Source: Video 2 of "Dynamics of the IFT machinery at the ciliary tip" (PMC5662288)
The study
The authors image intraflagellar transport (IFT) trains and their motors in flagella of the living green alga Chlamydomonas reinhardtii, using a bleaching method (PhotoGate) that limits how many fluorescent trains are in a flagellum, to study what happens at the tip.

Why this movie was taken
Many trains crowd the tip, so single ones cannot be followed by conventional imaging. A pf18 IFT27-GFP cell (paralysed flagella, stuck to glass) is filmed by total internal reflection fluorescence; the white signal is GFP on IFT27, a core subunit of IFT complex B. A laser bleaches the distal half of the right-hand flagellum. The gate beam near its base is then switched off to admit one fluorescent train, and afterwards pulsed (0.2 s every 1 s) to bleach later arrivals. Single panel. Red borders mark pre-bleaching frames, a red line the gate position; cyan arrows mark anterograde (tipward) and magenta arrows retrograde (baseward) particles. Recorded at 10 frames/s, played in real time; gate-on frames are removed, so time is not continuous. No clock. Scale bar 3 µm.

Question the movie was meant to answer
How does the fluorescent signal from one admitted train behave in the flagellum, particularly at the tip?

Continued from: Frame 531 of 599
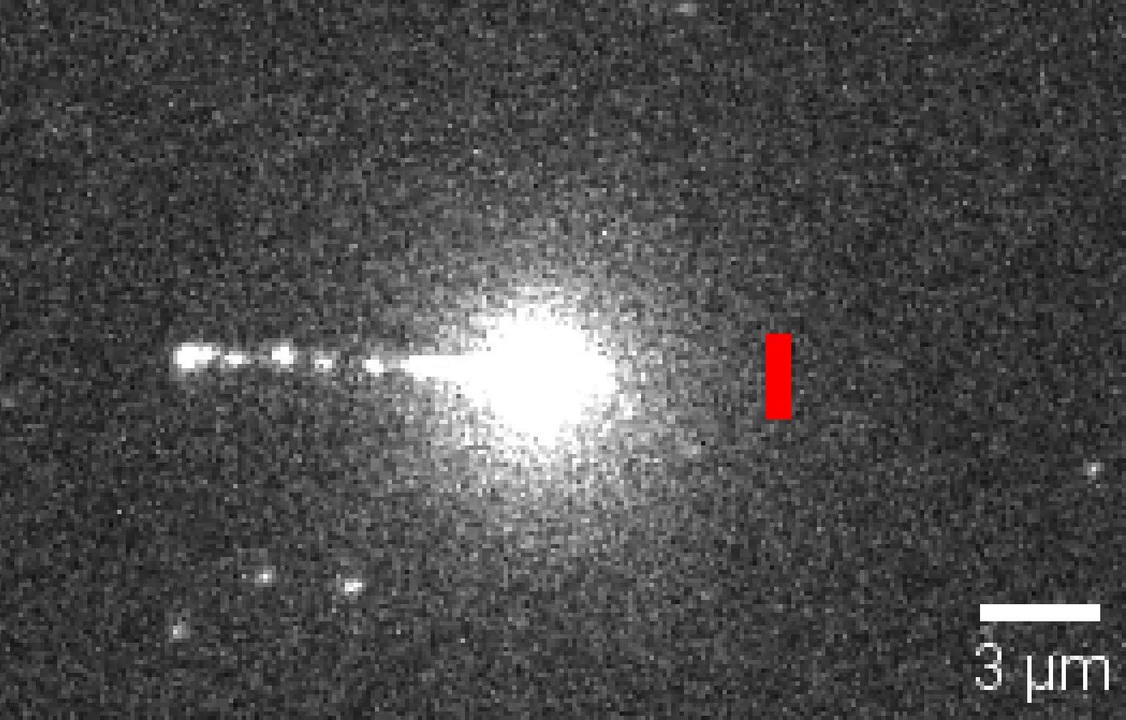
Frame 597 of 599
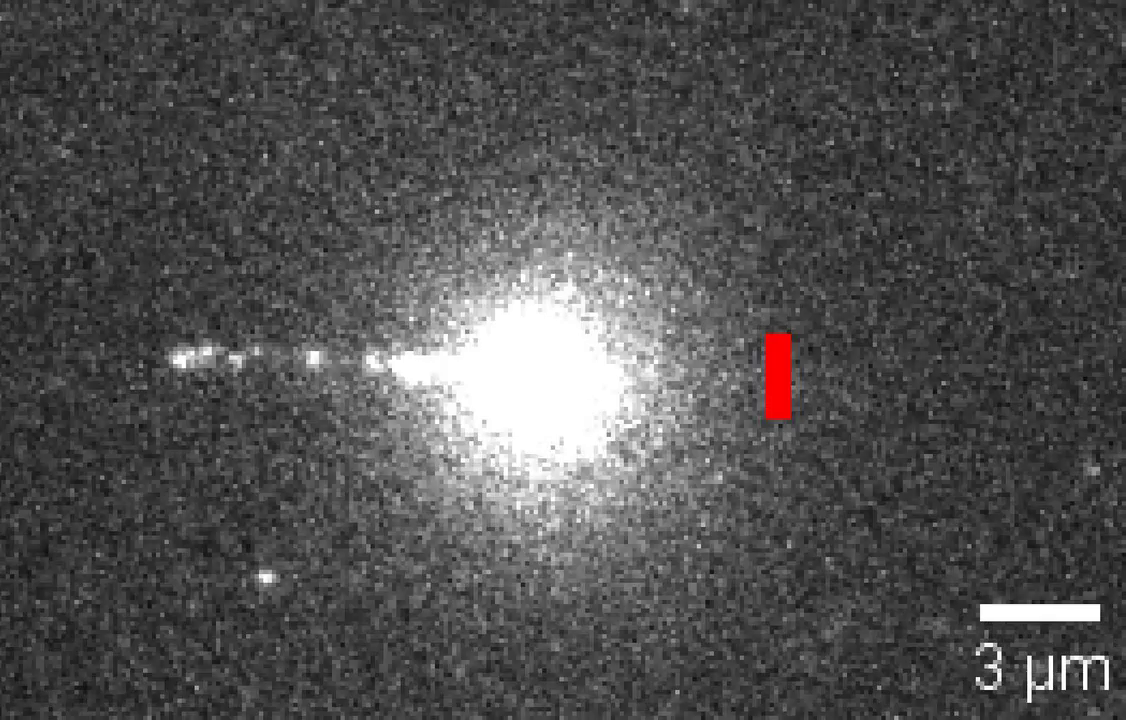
In the left flagellum, IFT-B is leaving the tip pool and travelling toward the cell body, most likely hauled by dynein-1b. A compact IFT27-GFP spot behind the tip shifts about 1.5 µm baseward by frame 575 (~1 µm/s). Another separates from the tip label after frame 564 and covers roughly 2.3 µm by frame 597 (~2.1 µm/s). These steady displacements make retrograde trains likely, though crowding leaves spot identity uncertain. The first was one of the two spots I thought might only be blinking at frame 531; it now looks like a returning train. The outbound spot nearest the tip meanwhile merges with the tip label by about frame 546. The tip label ends weaker and more broken up, fitting partial emptying plus photobleaching.

The right flagellum stays dark for another 2.2 s, which is longer than any earlier fading of a moving spot and so strengthens the case that both returning fractions were bleached at the gate. A single faint speck near the tip region around frame 575 does not persist, so no third fraction is evident. The overall result remains one admitted train and probably two separate returns, consistent with IFT-B splitting at the tip.

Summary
In this *Chlamydomonas* cell, IFT-B runs between the flagellar base and tip. From other work, kinesin-2 drives outward travel and dynein-1b the return; neither motor is visible here. Each recorded image fills three frames of the file, and the images around each gate pulse are held longer in place of the deleted ones, so 30 frames make one second. The bleaching step is the exception: one saturated image stands for an unknown time.

Both flagella begin with labelled trains and bright tips, and an outbound and an inbound train diverge in the right one. By frame 84 the right flagellum is bleached dark. One IFT27-GFP train enters (marked clearly by frame 138), moves tipward at roughly 1.4 µm/s and reaches the probable tip by frame 267. It stays compact while its signal fades and recovers. A following train disappears during a gate pulse at frame 225, most likely bleached.

A first labelled fraction starts back at about frames 351–365, some 3 s after arrival, and is lost near the gate by frame 426. A spot reappears at the tip by frame 466, leaves after about frame 471, some 6.8 s after arrival, and is lost by frame 525 during a gate pulse. Both returns run at about 1.7–1.8 µm/s where they are clearly seen. The right flagellum then stays essentially dark, while trains keep running both ways in the left one.

These speeds are somewhat below usual *Chlamydomonas* values (about 2.1 µm/s outbound and 3.6 µm/s inbound for another IFT-B protein, PMC7652414), but in the ordinary order: return faster than outward travel.

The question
The movie answers this partly. The admitted signal travels to the tip as one spot (frames 138–267), pauses there for about 3 s, then probably returns as two separate particles. The first is best seen at frames 390 and 405–420, the second at 466–517. No other labelled train was seen passing the gate, so IFT-B from one train most simply splits at the tip and its parts board different retrograde trains.

The weak points are blinking, an uncertain moment for the first departure, and near-noise tip signal while the first fraction returned. The returning spots look only modestly dimmer than the admitted one, so brightness does not prove a division, and an unseen second train is not fully excluded. The movie cannot show whether motors or IFT-A separate, or whether the parts mix with unlabelled IFT-B.

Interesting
1. The two fractions leave the tip a little under 4 s apart. Departure may depend on each piece joining a newly assembled retrograde train. Confidence is moderate for one cell. Measuring tip waits across many single-train recordings, with dynein-1b labelled in a second colour, would test this.

2. The following train is brighter near the base than the admitted one (about 1.5 times, with both partly saturated). Trains may enter carrying different amounts of IFT-B, although partial bleaching, blinking or distance from the glass could explain it; the admitted train later flares to nearly the same brightness. Confidence is low. Comparing IFT27-GFP brightness per train in unbleached flagella, and train lengths by electron tomography, would test it.

3. The unbleached left flagellum ends with weaker, sparser label and a fragmented tip pool (frames 1 and 597), its displayed signal falling to about half, with probable retrograde trains leaving in the last two seconds. The pool may empty in bursts when return outpaces arrival. The loss is clear, but photobleaching probably explains much of it. Kymographs at lower laser power, counting arrivals and departures, would separate the two.

